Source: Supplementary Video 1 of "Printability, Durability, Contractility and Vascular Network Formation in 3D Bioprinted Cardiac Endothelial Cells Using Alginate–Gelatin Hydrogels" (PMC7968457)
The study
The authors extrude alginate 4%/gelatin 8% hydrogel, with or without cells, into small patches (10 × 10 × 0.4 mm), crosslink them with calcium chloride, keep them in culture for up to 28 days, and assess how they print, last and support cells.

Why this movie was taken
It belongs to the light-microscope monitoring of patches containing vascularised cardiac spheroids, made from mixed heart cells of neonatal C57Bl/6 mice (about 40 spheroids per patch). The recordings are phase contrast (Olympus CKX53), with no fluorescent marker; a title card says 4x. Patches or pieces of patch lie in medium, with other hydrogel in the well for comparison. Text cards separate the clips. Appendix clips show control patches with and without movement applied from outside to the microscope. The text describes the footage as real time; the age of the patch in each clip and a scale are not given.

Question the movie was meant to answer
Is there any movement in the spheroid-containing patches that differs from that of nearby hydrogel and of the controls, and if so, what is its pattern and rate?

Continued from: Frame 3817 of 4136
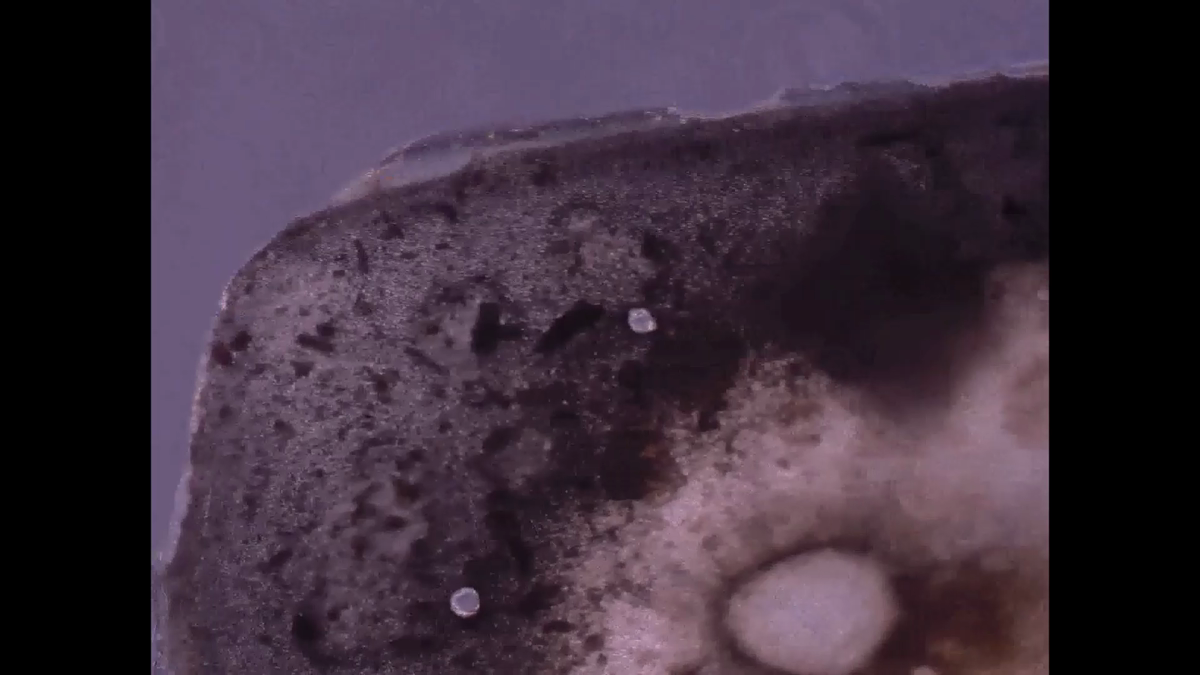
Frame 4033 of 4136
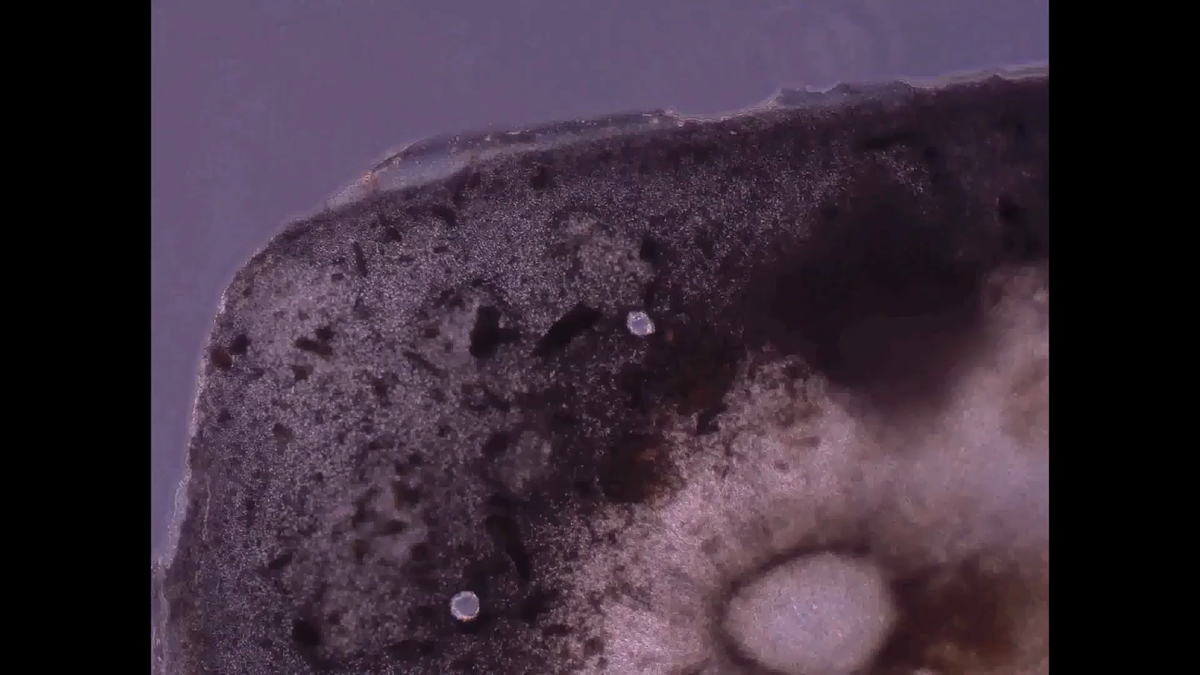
The control patch settles quickly after the push and does not keep oscillating. Margin, clumps, bright-rimmed bodies and pale oval make one last small sideways swing, nearly the same for all, within about 0.9 s at the assumed 30 frames per second. They then hold still to about 0.01–0.02% of the field width for about 6 s, long enough for some 26 beats at 258 per minute. Drag from the medium, viscous loss in the gel and friction with the dish probably absorb the energy, and the crosslinked network shows no lasting distortion. This supports the authors' caption, "Patch quickly returns to static state".

The push also triggers no visible twitching. In cultures of mouse ventricular cells, stretch briefly raises the beat rate, though a stretch-channel blocker did not prevent it (PMC9541716). The lack of response fits cells said to be non-contractile, but a shove that hardly strained the gel is a weak test.

A single knock therefore could not sustain oscillation in this patch; that would need repeated driving, by cardiomyocytes or by continuous agitation. The control weakens the case for an accidental jolt as the cause of motion in A and B, but does not show that their cells beat.

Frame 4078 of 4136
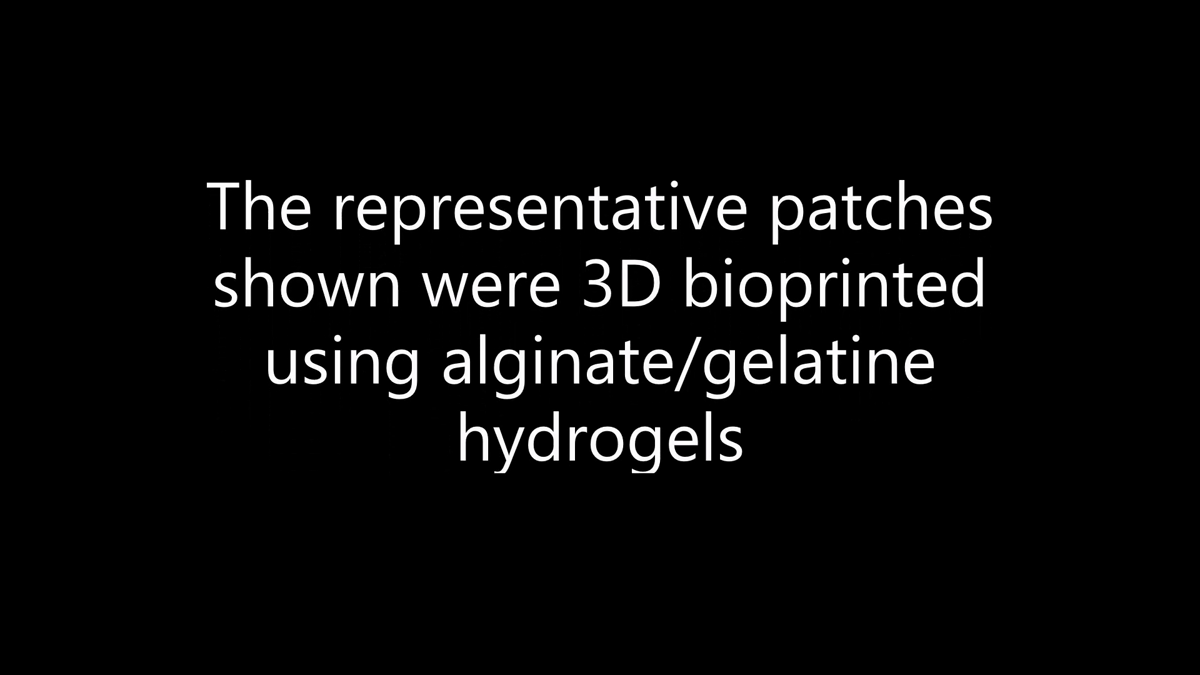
The control patch stays at rest until its clip ends, so the push leaves neither lingering oscillation nor any visible twitch in its reportedly non-contractile cells. No tissue is shown after that.

The authors' closing card says the patches shown were all printed in alginate/gelatine. A shared matrix makes the control more useful, because the same kind of gel would offer cells similar integrin sites on gelatin and similar calcium-alginate elasticity. It does not make the patches mechanically identical: time in culture, calcium loss, cell load and hold on the dish could all differ, and "representative" means chosen examples.

Overall, the spheroid patches moved to and fro against still surroundings, A mostly by sliding along its margin and B almost as a rigid piece, while the undisturbed control did not. Shaking the control produced small whole-patch jitter, and one strong push displaced it without starting an oscillation. Cardiomyocyte-driven motion in A and B is therefore plausible, but neither showed a centre of pull, and I could not measure 258 per minute. Tracking gel strain at every frame alongside calcium transients would test it.

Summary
Each patch is a calcium-alginate/gelatin gel that is itself passive. If cardiomyocytes beat in it, calcium-driven actin–myosin shortening must grip the gel, probably through gelatin, and strain it around sparse spheroids, with elastic recoil after each pull. Times are frame numbers; durations assume 30 frames per second.

Patch A (about 451–1610) swung to and fro along its margin, about 0.3% of the field width at the edge and 0.5–0.6% deeper in, with extremes spanning about 1%. Its grain smeared along the same line, probably from fast motion. Patch B (about 1621–2404) jittered by about 0.2%, nearly as a rigid piece, most strongly near 2100. Both returned to their resting position without compaction, and material outside them barely moved.

The control patch, reportedly carrying non-contractile cells, stayed still while specks drifted past (2566–3403). Jolts moved the medium from about 3459 and, from about 3600, made the gel jitter by about 0.2% and slip slightly. Between 3781 and 3817 a stronger push shifted the whole patch, by up to nearly 5% of the field. It settled by about 3840, then stayed still for about 6 s, with no visible induced twitching.

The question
The movie shows a difference. Patches A and B moved against nearly motionless outside material, whereas the undisturbed control held to a few hundredths of a per cent of the field. Camera or stage shake is therefore unlikely in A and B.

The pattern is irregular to-and-fro motion: sideways shear growing with depth in A, near-rigid shifting in B. No point in either pulled in its surroundings, and B's pale body simply moved with the gel.

I could not confirm 258 beats per minute. The views compared were seven frames apart, almost exactly one such cycle at 30 frames per second, and no single frequency stood out. A perfectly even beat at that rate would have looked almost frozen, so either the rhythm varies or the true frame rate differs; the rate remains the authors' report.

The cause is not settled. Shaking gave the control a whole-patch jitter close in size to B's, with free specks swinging many times farther. One knock sustained no oscillation, but continuous agitation of looser patches, beside fragments stuck to the dish, is not excluded. Cardiomyocyte contraction is plausible, not proven.

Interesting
1. Patch A's motion grows from its edge inwards, while B's is nearly uniform (955–1459, 1632–2404). A could be held at its edge, or dragged by contracting spheroids outside the field; B could be a looser piece. I am sure of the difference, not of its cause. Test: map gel strain over whole patches at every frame, with calcium imaging, before and after blebbistatin.

2. Spheroid-patch edges are frayed or notched, whereas the control edge is smoother (451, 1621, 2809). Calcium loss or cell-driven remodelling could weaken the gel, making it easier to move, but cutting or age could too. Low confidence. Test: image age-matched, uncut patches with and without spheroids, measuring stiffness and calcium, with protease inhibition.

3. Specks stream round the control patch, one apparently emerging from over its edge (3520). Flow could renew oxygen at the surface while deeper cells rely on diffusion; some specks could be shed cells. Flow is fairly certain; its effects and the specks' identity are guesses. Test: track beads, stain collected specks, and map oxygen and viability by depth.

